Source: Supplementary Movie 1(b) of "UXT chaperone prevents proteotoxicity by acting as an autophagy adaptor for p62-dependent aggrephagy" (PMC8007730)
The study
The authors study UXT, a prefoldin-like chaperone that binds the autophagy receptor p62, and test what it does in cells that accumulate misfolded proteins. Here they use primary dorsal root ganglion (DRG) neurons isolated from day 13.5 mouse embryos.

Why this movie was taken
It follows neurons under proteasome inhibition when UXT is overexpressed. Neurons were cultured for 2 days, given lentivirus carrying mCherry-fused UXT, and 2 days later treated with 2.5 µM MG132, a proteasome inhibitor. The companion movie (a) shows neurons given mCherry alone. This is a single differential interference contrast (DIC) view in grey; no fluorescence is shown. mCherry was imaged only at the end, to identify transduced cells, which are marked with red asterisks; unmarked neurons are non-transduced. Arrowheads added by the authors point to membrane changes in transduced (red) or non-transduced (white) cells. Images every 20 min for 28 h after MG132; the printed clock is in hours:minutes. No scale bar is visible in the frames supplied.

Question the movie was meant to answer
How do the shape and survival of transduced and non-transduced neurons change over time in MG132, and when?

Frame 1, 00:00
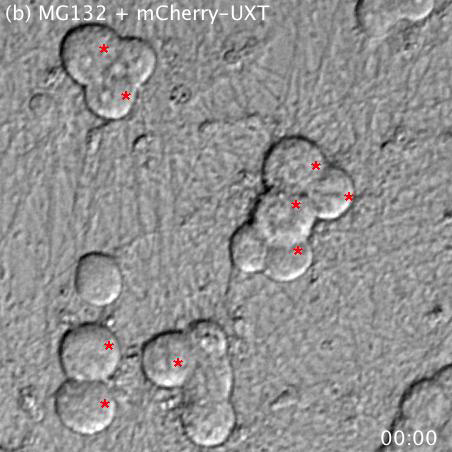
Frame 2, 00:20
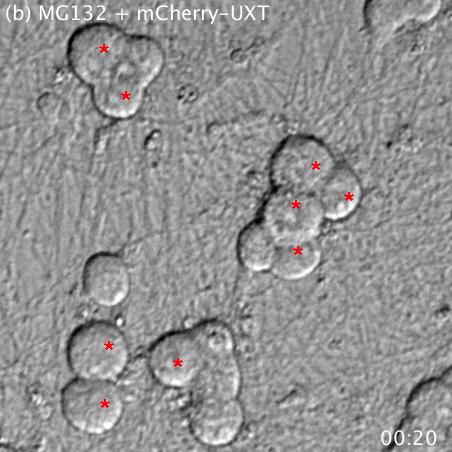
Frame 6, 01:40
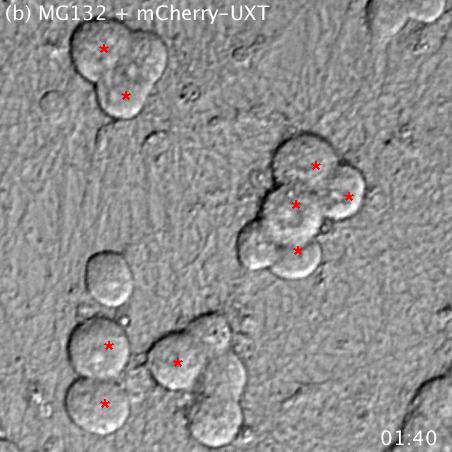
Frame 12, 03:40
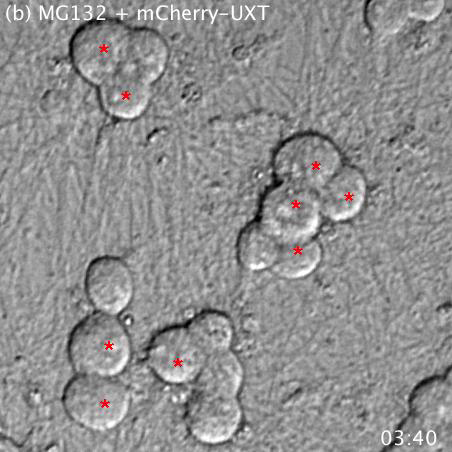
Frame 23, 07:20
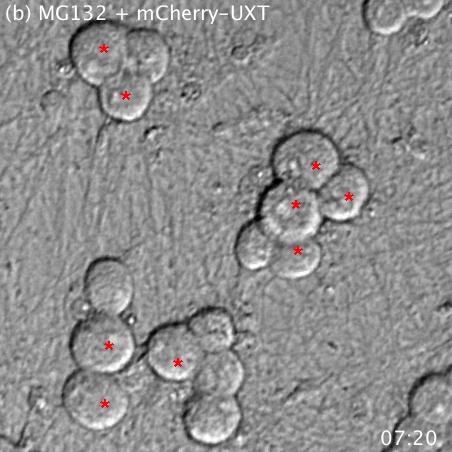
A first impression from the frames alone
Initial soma size may predict survival as well as UXT status does. Seen in frames: the three marked somata still full-sized at 28:00 and the two that only begin contracting late are among the largest at the start, while the unmarked cluster somata are mostly small and all fail by 18:20. The three small marked somata fail at about 13:00, 21:00 and 25:00, two of them later than every unmarked cluster soma. Established: DRG neurons include subtypes that differ in size and trophic dependence. Inference: subtype or proteostasis capacity linked to size could set the time to failure, with UXT adding a delay, so size confounds the comparison.

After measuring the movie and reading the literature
Larger sensory neurons tended to die later
In two small fields of cultured mouse sensory neurons with protein disposal blocked, neurons with larger cell bodies tended to die later, including in the field without the protective protein UXT, but the trend was not clear among cells carrying no added gene at all.

The test this idea most needs, size among cells with no added gene, did not come out clearly. In the control movie 19 unmarked neurons give a concordance of 0.62 (p=0.09), and in this movie six give 0.50, with the largest failing first. The finding stands only in narrower form.

What is seen: I outlined 15 whole somata before any failed and timed each one's first abrupt contraction, unblinded. The three that are intact at 28 h are the three largest, all marked. Size ranks failure well over the field (0.83, p=0.0007), and the 9 marked neurons start larger than the 6 unmarked ones (median 2607 against 1778 px2, p=0.026). The first reader's description holds, but omits a large marked soma that fails at 22:40.

Size and UXT go together here, so this movie cannot separate them. The mCherry-only movie can, since no cell carries UXT. There 21 of 24 neurons fail and size again predicts the order (0.69, p=0.007). Both cells above about 21 µm survive, one of them non-transduced, against 1 of 22 below (p=0.011, cut chosen afterwards). Much rests on those three survivors: without them the concordance is 0.60 (p=0.12), and without the cluster holding two of them p=0.10. A large-looking unmarked cell at the edge, which I excluded, also fails.

Size does not explain UXT away. Over 39 cells the UXT hazard ratio moves from 0.30 to 0.65 and is no longer distinguishable from one when size is included, while size keeps its effect. Yet within size bins UXT neurons outlast others (p=0.015), and two of three mid-sized UXT cells outlive 14 of 15 size-matched cells. Labels were read only at the end and may inflate the gap, although one control cell dead since about 5 h still shows colour.

The paper plots survival by construct with 251 and 72 neurons and does not discuss soma size in what I read. Its result is not overturned by one field. What is supported is that this illustrative movie is imbalanced for size, and that size tracks survival in the field without UXT. Cause is untested: sensory subtype, transgene level, stronger NGF signalling or greater reserve could each account for it. Small sensory neurons are already known to be lost first after nerve injury. Left as new is the single-cell timing under proteasome block, which needs blinded, size-matched measurement over many fields.

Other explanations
1. Size stands in for transgene level or transduction (large cells express more, or the construct enlarges cells). For: marked cells are larger in the UXT movie; large somata look brightest in Fig. 2c; size is clearest among marked cells (5 control marked C=1.00, p=0.03; 9 UXT marked C=0.94) and not established among unmarked ones. Against: control marked cells are not significantly larger (1892 against 1658, p=0.45); one of the three control survivors is non-transduced. About 20%.

2. Cluster effects (small cells sit in clumps and die together). For: dropping control cluster a removes significance (p=0.10). Against: dropping any other cluster keeps it (p≤0.017), and large survivors touch dying small cells. About 10%.

3. Endpoint labelling bias: mCherry was imaged only at the end, so early-bursting cells may lose label and be called non-transduced. Against: one control cell that failed at about 5:20 is still marked and faintly red. It could inflate the UXT gap but not the size trend over all control cells.

4. Measurement artefact (overlap, focus, early contraction, unblinded timing). Against: three size measures agree; noise lowers the control C to a median of 0.64-0.66. About 5%.

5. Chance in one field per condition. About 10%.

Neurotrophin subtype is unresolved: the cultures had NGF only, and E13.5 DRG grown in NGF express abundant TrkA and TrkB but little TrkC, which makes TrkC proprioceptors unlikely as the large survivors. Inference.

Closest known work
NEAREST: PMC11562755 (opened): after axotomy small-diameter DRG neurons are lost preferentially, above all Mrgprd+ cells, with no major loss of myelinated ones; Mrgprd+ cells are also lost in culture without growth factors. Same: small DRG neurons are the vulnerable ones. Different: adult, axotomy or trophic loss, population counts; and within the Trpm8, Calca and Thy1 populations there was no soma-size bias. What is left as new: a size-to-death-time relation for single embryonic DRG neurons in MG132, and the size imbalance in this published movie.

PMC4022313 (opened): bortezomib in rat shifts marker expression in small and medium DRG neurons and affects mostly small fibres, with no obvious DRG neuron damage. No single-cell death timing.

PMC3313987 (opened): small neurons respond to NGF more often, larger ones more strongly (Erk1/2). No survival data.

PMC7877462 (opened): E13.5 NGF- and BDNF-dependent DRG neurons degenerate by different pathways. No soma-size analysis in the passages read.

PMC3772181 and PMC2741119: openings only. No paper was found relating soma size to death time of individual DRG neurons in MG132 (nine searches, open-access titles and abstracts only).

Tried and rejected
Automatic failure times from tracked area: rejected, contours drift onto neighbours or ghost blebs after death. Size as a graded predictor among unmarked cells: not established (C=0.50; C=0.62, p=0.09). Cox with marked status and movie added: size stays (HR 0.51, z=-3.4), UXT becomes uninformative (HR 1.42, z=0.4), but four terms are too many for 39 cells. Movie 1(c) as a size test: too few positive cells and poor outlines. Edge-cropped cells excluded, including one large-looking control cell that fails. A pooled, movie-stratified test of the 25 unmarked cells was not run.

